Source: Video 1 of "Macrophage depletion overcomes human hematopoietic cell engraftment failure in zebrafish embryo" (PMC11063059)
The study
The authors label human blood cells with a lentiviral vector, transplant them into zebrafish embryos that do not yet have mature adaptive immunity, and follow the fate of the transplanted cells by live imaging.

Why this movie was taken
It belongs to the first description of transplanted human leukemia cells in untreated hosts. Jurkat cells expressing nuclear eGFP (JK-GFP) were injected into a wild-type embryo at 36 h post fertilization; in this experiment 50–200 cells were put in the caudal vein. Embryos were anaesthetised, mounted in agarose and imaged from the side, head to the left. The image is greyscale; the GFP signal marks the human cells, and no host cell type has its own marker. Three panels are stacked: 4 (top), 6 (middle) and 7 (bottom) days post transplantation (dpT). The legend gives 1 frame per 3 min; there is no printed clock or scale bar. The circle with crossed lines is not explained in the paper and looks like an overlay.

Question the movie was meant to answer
Are labelled human cells present at each of these days, where are they in the embryo, and do they move or change in number?

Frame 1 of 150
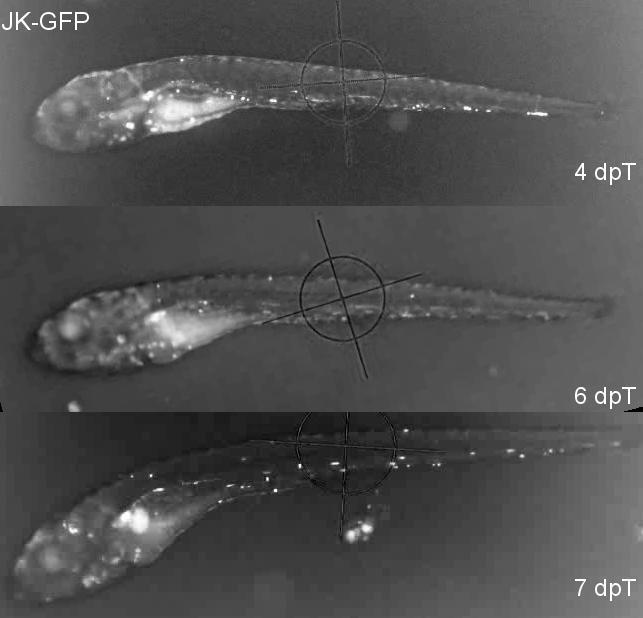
The system is a zebrafish larva carrying human T-cell leukemia cells. Jurkat cells, marked by nuclear eGFP, entered the caudal vein at 36 h post fertilization, so the host is now roughly 5.5, 7.5 and 8.5 days old in the three panels. Blood from that vein returns to the heart and is pumped around the body again, so injected cells can spread, lodge in narrow vessels or settle. The ventral tail also holds the caudal hematopoietic tissue, a niche where blood stem cells normally expand. A host this young lacks mature T and B cells, but its macrophages and neutrophils already work, so the graft's fate depends on its own survival and division and on innate clearance.

At all three ages, compact bright spots line the ventral tail and trunk, consistent with human cells in or beside the caudal vessels and hematopoietic tissue; others lie near the heart and gills, and a few dorsally. At 4 dpT some form short rows along the ventral tail, probably cells held within a vessel or niche. The broad glow of the yolk and gut region is probably autofluorescence, and reflective pigment cells or GFP debris inside macrophages could mimic some spots. One frame cannot show whether cells move or divide, and differing contrast makes counts between days unreliable.

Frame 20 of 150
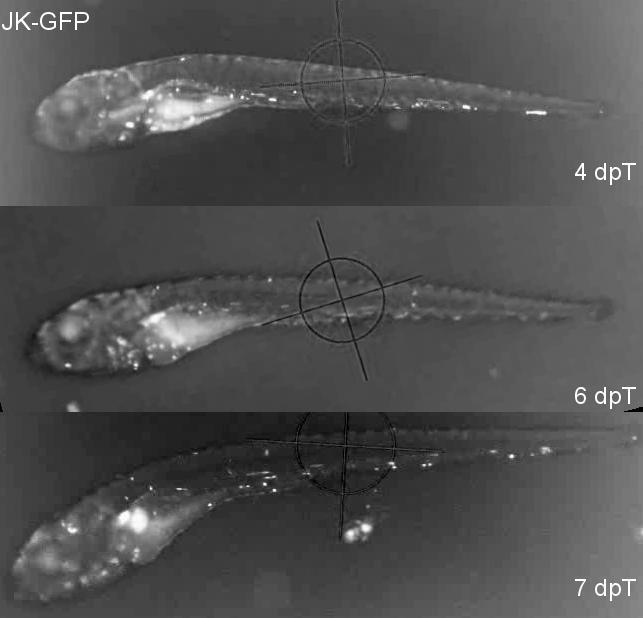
The human cells separate into held and moving groups, most clearly at 7 dpT. Each recorded image there is repeated for about ten frames and sometimes overlaps the next, so this stretch holds only three images and elapsed time cannot be read from the frame count.

A tight pair above the rear gut and a spot just behind it keep their places, while a bright cell along the ventral gut edge and a close pair in the tail each move slightly toward the head at every new image. Small steps in one direction fit crawling along a vessel wall or tissue track, since free blood flow would carry cells much farther between images. Other spots come and go, and a curved streak above the front gut brightens, then is gone.

At 4 dpT the bright tail groups stay while fainter streaks beside them change. At 6 dpT spots over the yolk hold, but those around the gills rearrange clearly. Held cells are probably wedged or adhering to endothelium or niche stroma. The steady movers cannot be fixed pigment cells, but macrophages carrying GFP debris remain possible. No division is evident.

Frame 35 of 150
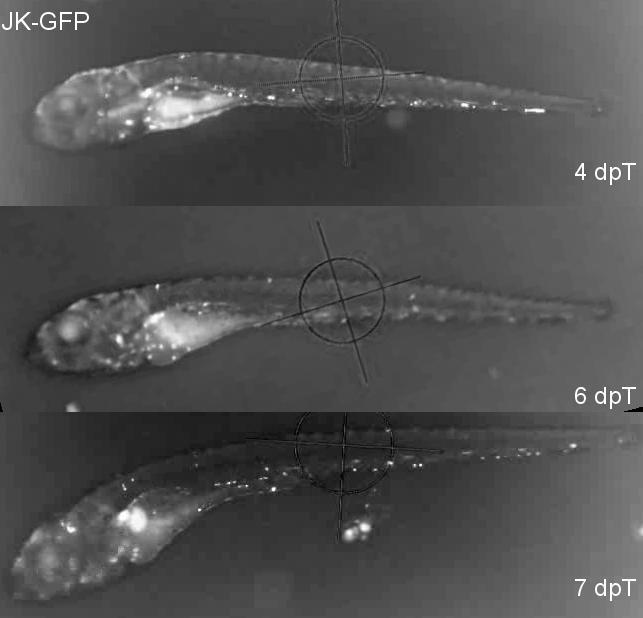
The leukemia cells keep advancing toward the head at some sites while others stay anchored, across two further recorded images at 7 dpT. The bright cell at the ventral gut edge takes two more forward steps of similar length, and the close pair in the tail advances with its spacing unchanged. Such even steps argue for active crawling, or slow movement along a vessel wall, over cells let go into flow and caught again. Above the rear gut the tight pair stays, and the spots around it spread from a compact cluster into a longer row, so part of that regrouping is cells coming and going beside anchored ones. A spot just behind the gut and the bright tail groups at 4 dpT also hold, as adherent or wedged cells would.

At 6 dpT the spots around the gills and heart change between one recorded image and the next, with the ventral cluster thinning. Spots over the yolk persist nearby, which argues against general signal loss. The beating heart, a change of focus or cells moving away could all do this; death or clearance cannot be shown, nor can division.

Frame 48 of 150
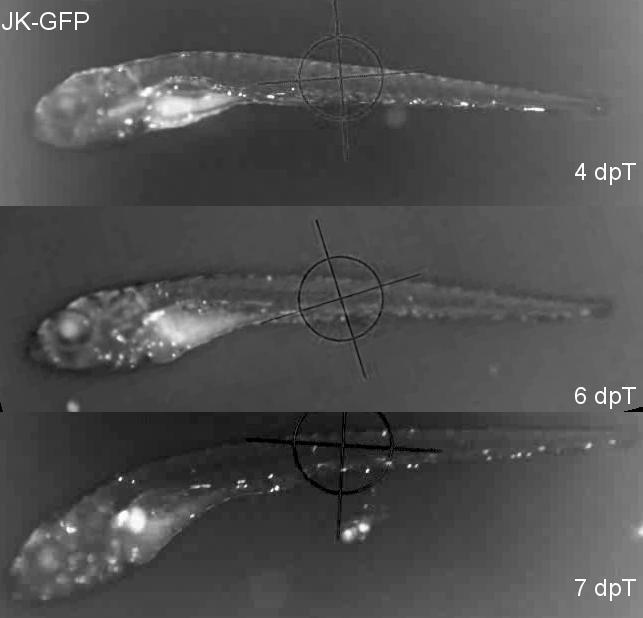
The leukemia cells again divide into anchored and advancing ones, and at 7 dpT the whole stretch contains one change of recorded image. The row above the gut therefore does not rest and then jump; one image is repeated, briefly overlaps the next, and is replaced. Across that change the tight pair above the rear gut stays, and two further spots now lie just above it, making the group look denser. A short streak appears in front of it. The cell at the ventral gut edge, the close pair in the tail and the rearmost tail cell each take another step toward the head. Their steps are small and share a direction, which fits crawling or slow movement along a wall and does not need a surge of blood. The groups may be cells side by side; no nucleus is seen dividing.

At 6 dpT several spots are again visible around the gills and heart, so the earlier thinning there probably reflected movement or focus and was not lasting clearance. Spots over the yolk remain, as does the rearmost tail group at 4 dpT. Net cell number remains unresolved.

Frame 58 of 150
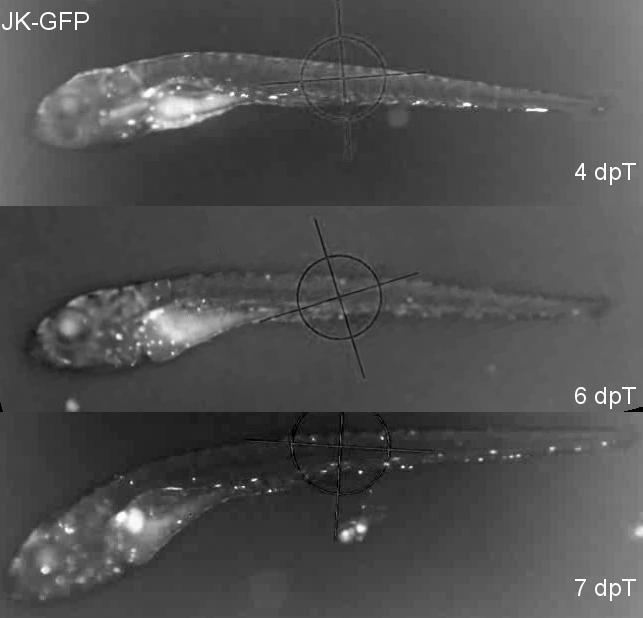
Most of the anchored cells stay while the movers take one more step, because 7 dpT again shows a single change of recorded image here. The pair above the rear gut keeps its place; the two spots that sat above it are gone, and the row looks looser. A streak now lies farther forward above the gut, which could be the earlier one advanced or different cells. The cell at the ventral gut edge makes its longest step so far toward the head, and the rearmost tail cell and the close tail pair also advance. Because the fixed pair and the body outline do not shift with them, the cells are moving through the larva; slow crawling fits this better than transport in blood. A bright spot appears at the rim of the lens for this one image.

At 6 dpT, spots around the gills and heart change while those over the yolk stay, probably moving or refocused cells beside held ones. At 4 dpT the rearmost tail group persists. No division or clearance is evident.

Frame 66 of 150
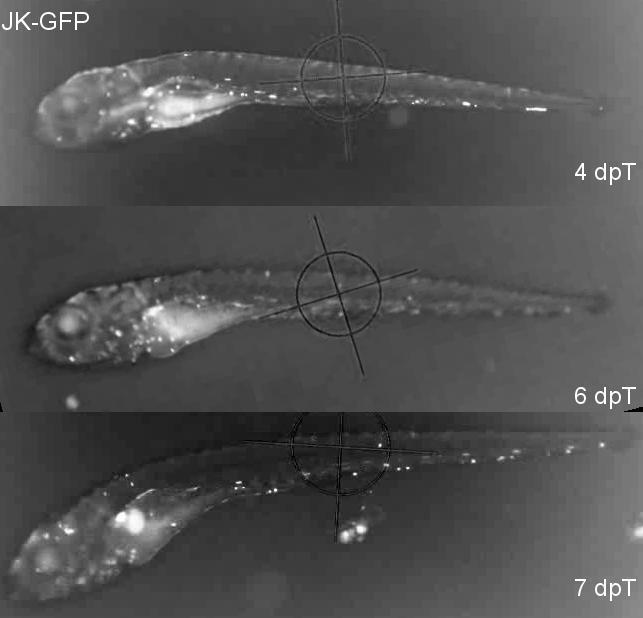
The anchored pair above the rear gut at 7 dpT stays through another change of recorded image, which explains why this region keeps returning to a familiar layout. The tight group there is that same pair with one extra spot just above it, so the resemblance to earlier images does not require cells to relodge at preferred sites. Two cells just behind the gut also lie at previously occupied positions. Meanwhile the cell at the ventral gut edge moves forward once more and the tail movers creep toward the head, keeping slow directed movement the likelier reading for them. A curved streak now follows the upper edge of the front gut, and the bright spot at the lens is lost. The streak could be stretched or closely spaced cells in a vessel there, or reflection from the swim bladder or gut lining.

At 4 dpT, trunk spots above the gut spread out while the rearmost tail group stays. At 6 dpT a spot under the jaw shifts rearward slightly and gill spots change, beside persistent ones over the yolk. No division or clearance is evident.

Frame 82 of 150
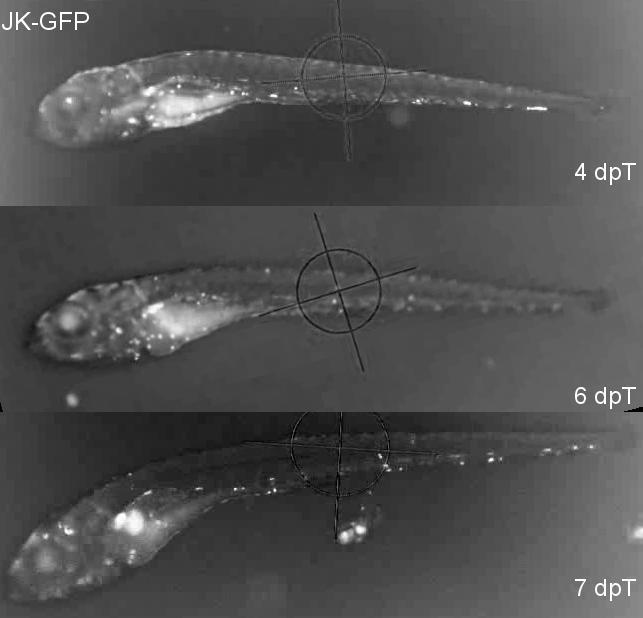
At 7 dpT the leukemia cells show directed movement beside firm retention, over two further recorded images. The spot that now stands out over the gut is not a new arrival; it is the cell that has been advancing along the ventral gut edge, now two steps farther forward and dimmer by the end, perhaps because it lies deeper or against brighter tissue. The rearmost tail cell and the close tail pair also step toward the head. The pair above the rear gut and the two cells just behind the gut hold throughout, while the extra spot above the pair goes, leaving a looser row. A cell that follows one line through successive images is more likely crawling, or riding slowly along a vessel wall, than being released into blood.

The streak along the front-gut edge changes length and position between images, so a fixed reflective edge alone would not explain it.

At 6 dpT the spot under the jaw moves rearward again, and a cell near the tail end moves toward the head, beside persistent spots over the yolk. At 4 dpT the rearmost tail group persists while a trunk spot above the gut fades. No division or clearance is evident.

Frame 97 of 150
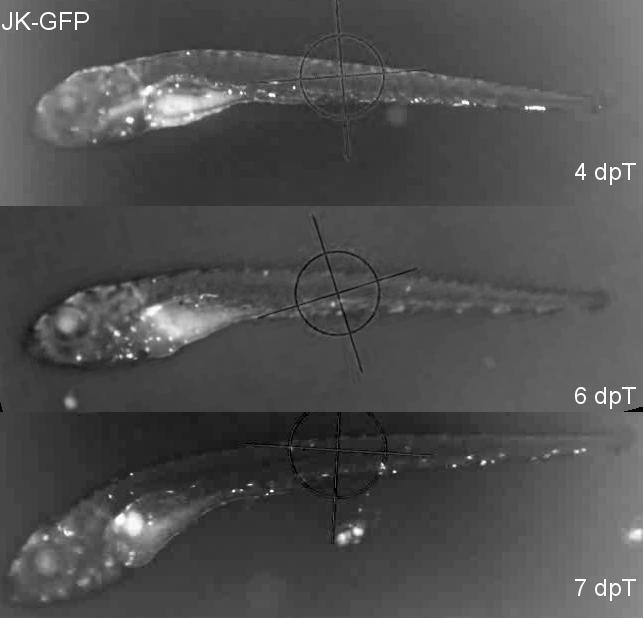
The leukemia cells remain partly anchored and partly advancing, with one new recorded image at 7 dpT. The cell that has crossed the gut now sits beside a small fixed spot close to the brightest gut-region patch. In the tail, the leading cell of the close pair reaches and passes a spot that has not moved, direct evidence that neighbours in the same region differ in how firmly they are held. The rearmost tail cell also steps forward, and the pair above the rear gut stays.

At 4 dpT a small cluster around the heart and gills, seen in a single recorded image, is gone in the next, and short rows brighten in the trunk just behind the gut. The bright eye spot there lasts equally briefly. At 6 dpT scattered spots above the gut give way to a thin streak and gill spots regroup beside persistent ones over the yolk. The streak may be cells lined up in a small vessel or one cell moving during the exposure, though reflection from the swim bladder or gut edge could look alike. The spot under the jaw keeps moving rearward. The rearmost 4 dpT tail group stays, as firm adhesion or wedging would allow. No division or clearance is evident.

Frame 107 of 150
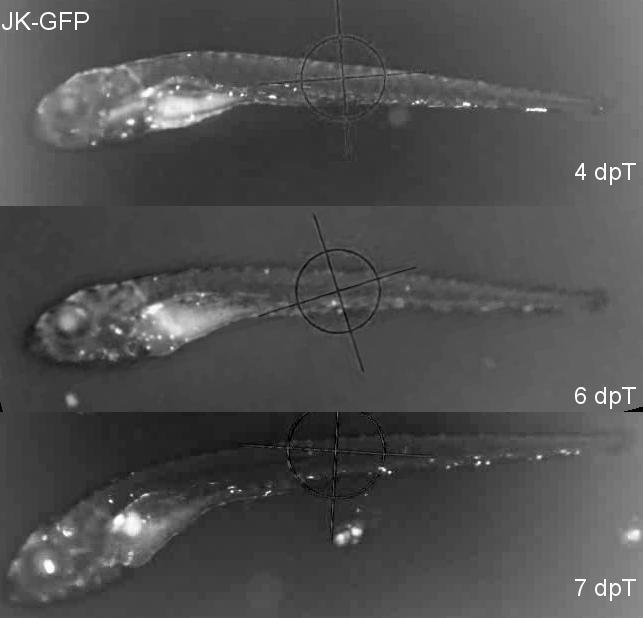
The anchored leukemia cells keep their sites through one more recorded image at 7 dpT, and the moving ones step on. The pair above the rear gut is joined by a spot just above it, so the row looks tighter without the pair itself having moved. The cell that crossed the gut reaches the edge of the brightest gut-region patch and becomes hard to separate from it. The tail cells again lie slightly nearer the head. At 6 dpT the bright ventral gill cluster thins in a single image change while spots over the yolk persist, suggesting relocation or a focus change and not general signal loss.

A bright object appears over the lens at 7 dpT and is larger than nearby single-cell spots. At this age hyaloid vessels form a basket around the lens (PMC2169232), so a cell in one of them, enlarged by the lens in front of it, is possible; reflection or a particle outside the eye would look similar.

The rearmost 4 dpT group persists. No division or clearance is evident.

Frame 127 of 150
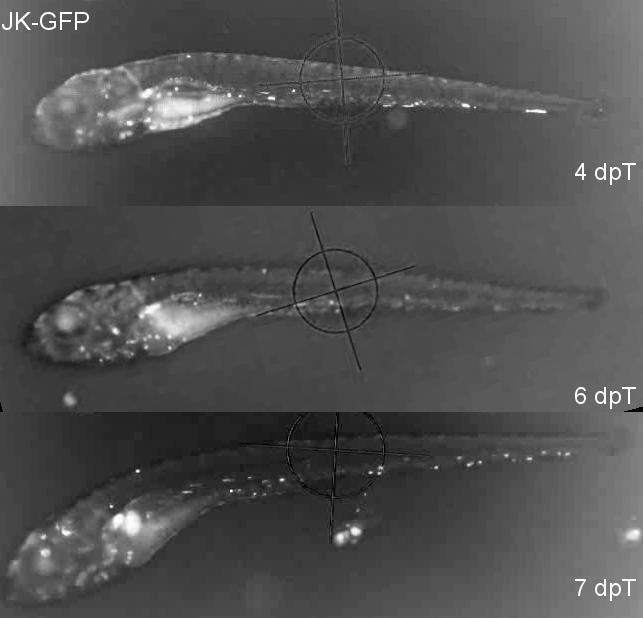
The leukemia cells at 7 dpT loosen further while the anchored pair above the rear gut remains, across two new recorded images. Around that pair a spread row of round spots and short streaks forms along the trunk axis. The streaks could be cells moving during an exposure, stretched cells or short files; part of the crowding comes from one image overlapping the next. One of the two cells just behind the gut now leaves its long-held place and moves forward in two small steps. The tail cells move headward as well, and cells ahead of the unmoving tail spot begin to separate into single file. The fixed pair, that tail spot and the tail tip do not shift with them, so this is migration of cells and not movement of the larva.

At 6 dpT a thin streak forms in the trunk above the gut and gill spots regroup, while the arc of spots over the yolk persists. At 4 dpT, cells around the heart and gills rearrange, but the rearmost tail group stays. The object over the 7 dpT lens becomes smaller and shifts between images, as a moving cell or particle would. No division or clearance is evident.

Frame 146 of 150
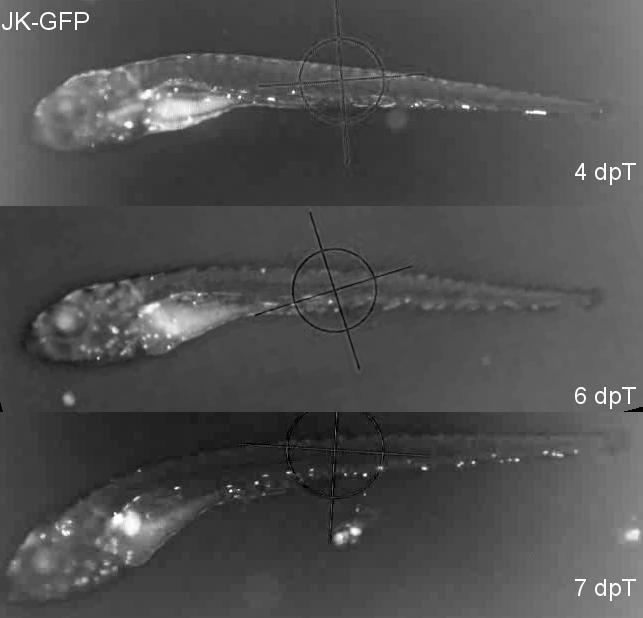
The leukemia cells at 7 dpT fill the trunk behind the gut mainly by moving forward from the tail. Over two new recorded images, several cells that have passed the unmoving tail spot advance in single file toward the head, each by a similar small distance, and occupy a stretch that had been sparse. Headward is the direction of venous return, but blood would not carry cells in such short, matching steps, so crawling along the vein or its surrounding tissue, or being held back along its wall, is more likely. The cell that left its place just behind the gut advances a little more and then fades, while the pair above the rear gut and the tail spot stay. Other spots above the gut regroup without a route that can be followed. The curved streak at the front-gut edge returns and then shortens, so it is probably not only a fixed reflective edge; a passing cell or cell file remains possible.

At 4 dpT, spots around the heart and gills thin out, yet the rearmost tail group stays. At 6 dpT the trunk streak fades and gill spots shift beside the persistent arc over the yolk. No division or clearance is evident, and net number stays unresolved.

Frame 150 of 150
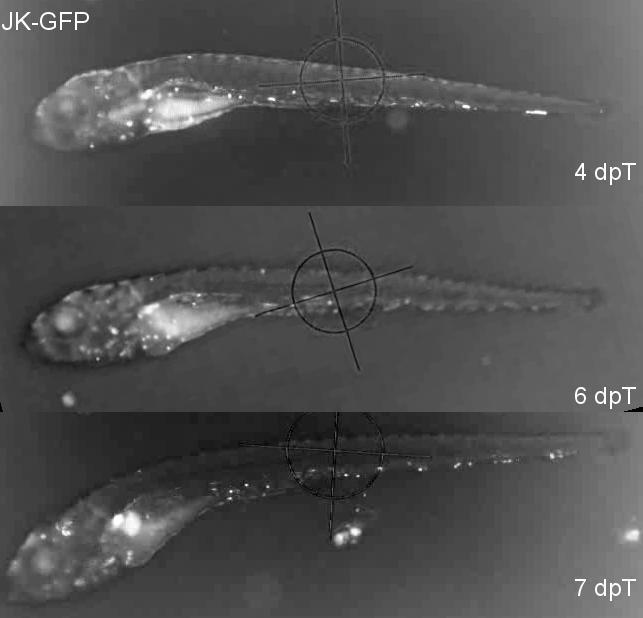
The leukemia cells end the recording as they have been throughout, with anchored cells beside slow headward movers. The 7 dpT panel repeats one image until the last frame, so its stillness until then is not evidence of lodging. In the final image the cells in single file behind the gut are again slightly nearer the head, the tail groups shift, a spot above the gut fades, and new spots surround the pair above the rear gut, which stays. Ventral head spots also change; movement or focus could cause this. The faint comb-like streaks are probably overlap of two images and should not be read as cells in flow.

At 4 dpT, gill and ventral trunk spots change slightly, but the rearmost tail group stays, completing retention through every recorded image. At 6 dpT the arc over the yolk persists. Cells consistent with the graft are thus present at all three ages, some firmly held and others mobile. No division or clearance is evident, and the movie cannot settle whether their number changes.

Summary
Jurkat cells entered the caudal vein at 36 h post fertilization, and the host's circulation can carry them through heart, gills, trunk and tail. Spots consistent with these cells lie along the ventral trunk and tail and around the heart and gills at 4, 6 and 7 dpT. Each panel contains only about 14–17 different recorded images, each repeated for about 9–12 frames. The recording therefore spans about 45 min if the stated 3 min separates images, or about 7.5 h if it separates frames.

At 4 dpT most bright trunk and tail spots stay put, including the rearmost tail group, as wedged or adherent cells would. At 6 dpT an arc over the front of the yolk and gut region persists beside changing gill spots. At 7 dpT a pair above the rear gut and one tail spot hold throughout, while other cells move slowly toward the head. One crosses about an eighth of the body length along the ventral gut edge, and a close pair in the tail advances about as far, passing the held spot. Small, evenly directed steps favour crawling or slow movement along a wall over transport in free blood. No division, death or clearance was seen.

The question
The movie answers partly. Presence and location are fairly clear: frames 1 and 150 show spots at all three ages, although autofluorescence, reflection or GFP debris in macrophages could account for some. Movement is clear. From one recorded image to the next, about three quarters of trunk and tail spots keep their place at 4 dpT, half at 6 dpT and a third at 7 dpT, against 10–20% expected by chance. Moving tail spots shift headward by about 1% of body length per image at 7 dpT and 2% at 6 dpT, with no common shift at 4 dpT. These differences may reflect age, the individual larva, the interval between images or fixed host signal, so they are not rates. Number is not answered: detected trunk and tail spots rise and fall without a steady trend, contrast differs between panels, and the panels may show different larvae. Lack of visible division says little at this scale; a confocal movie from the same study shows a labelled nucleus splitting in two in the tail niche.

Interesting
1. The rearmost 4 dpT tail group keeps the same place and length in every image (frames 1–150). It could be a file of cells wedged in a narrow vein, cells adhering to endothelium, or cells settled outside the vessel. Other human leukemia cells leave vessels and cluster in this niche (PMC11364250). Retention is certain; the cause is not, and a fixed host structure is not excluded. Confocal imaging in a host with labelled endothelium, with integrin blockade and size-matched beads, would separate these.

2. Tail cells at 7 dpT move headward in step with one another and past held neighbours (frames 20–150). They may be crawling along or inside the caudal vein, or be macrophages carrying GFP debris. The direction is well supported; cell identity and speed are not. Time-stamped confocal imaging with labelled macrophages and vessels, with and without blood flow, would test this.

3. The arc at the front of the yolk and gut region at 6 dpT persists while gill spots change. It could be settled human cells, macrophages holding GFP debris, or host autofluorescence. Confidence is low. A macrophage reporter, human-specific antibody staining and uninjected siblings would distinguish them.

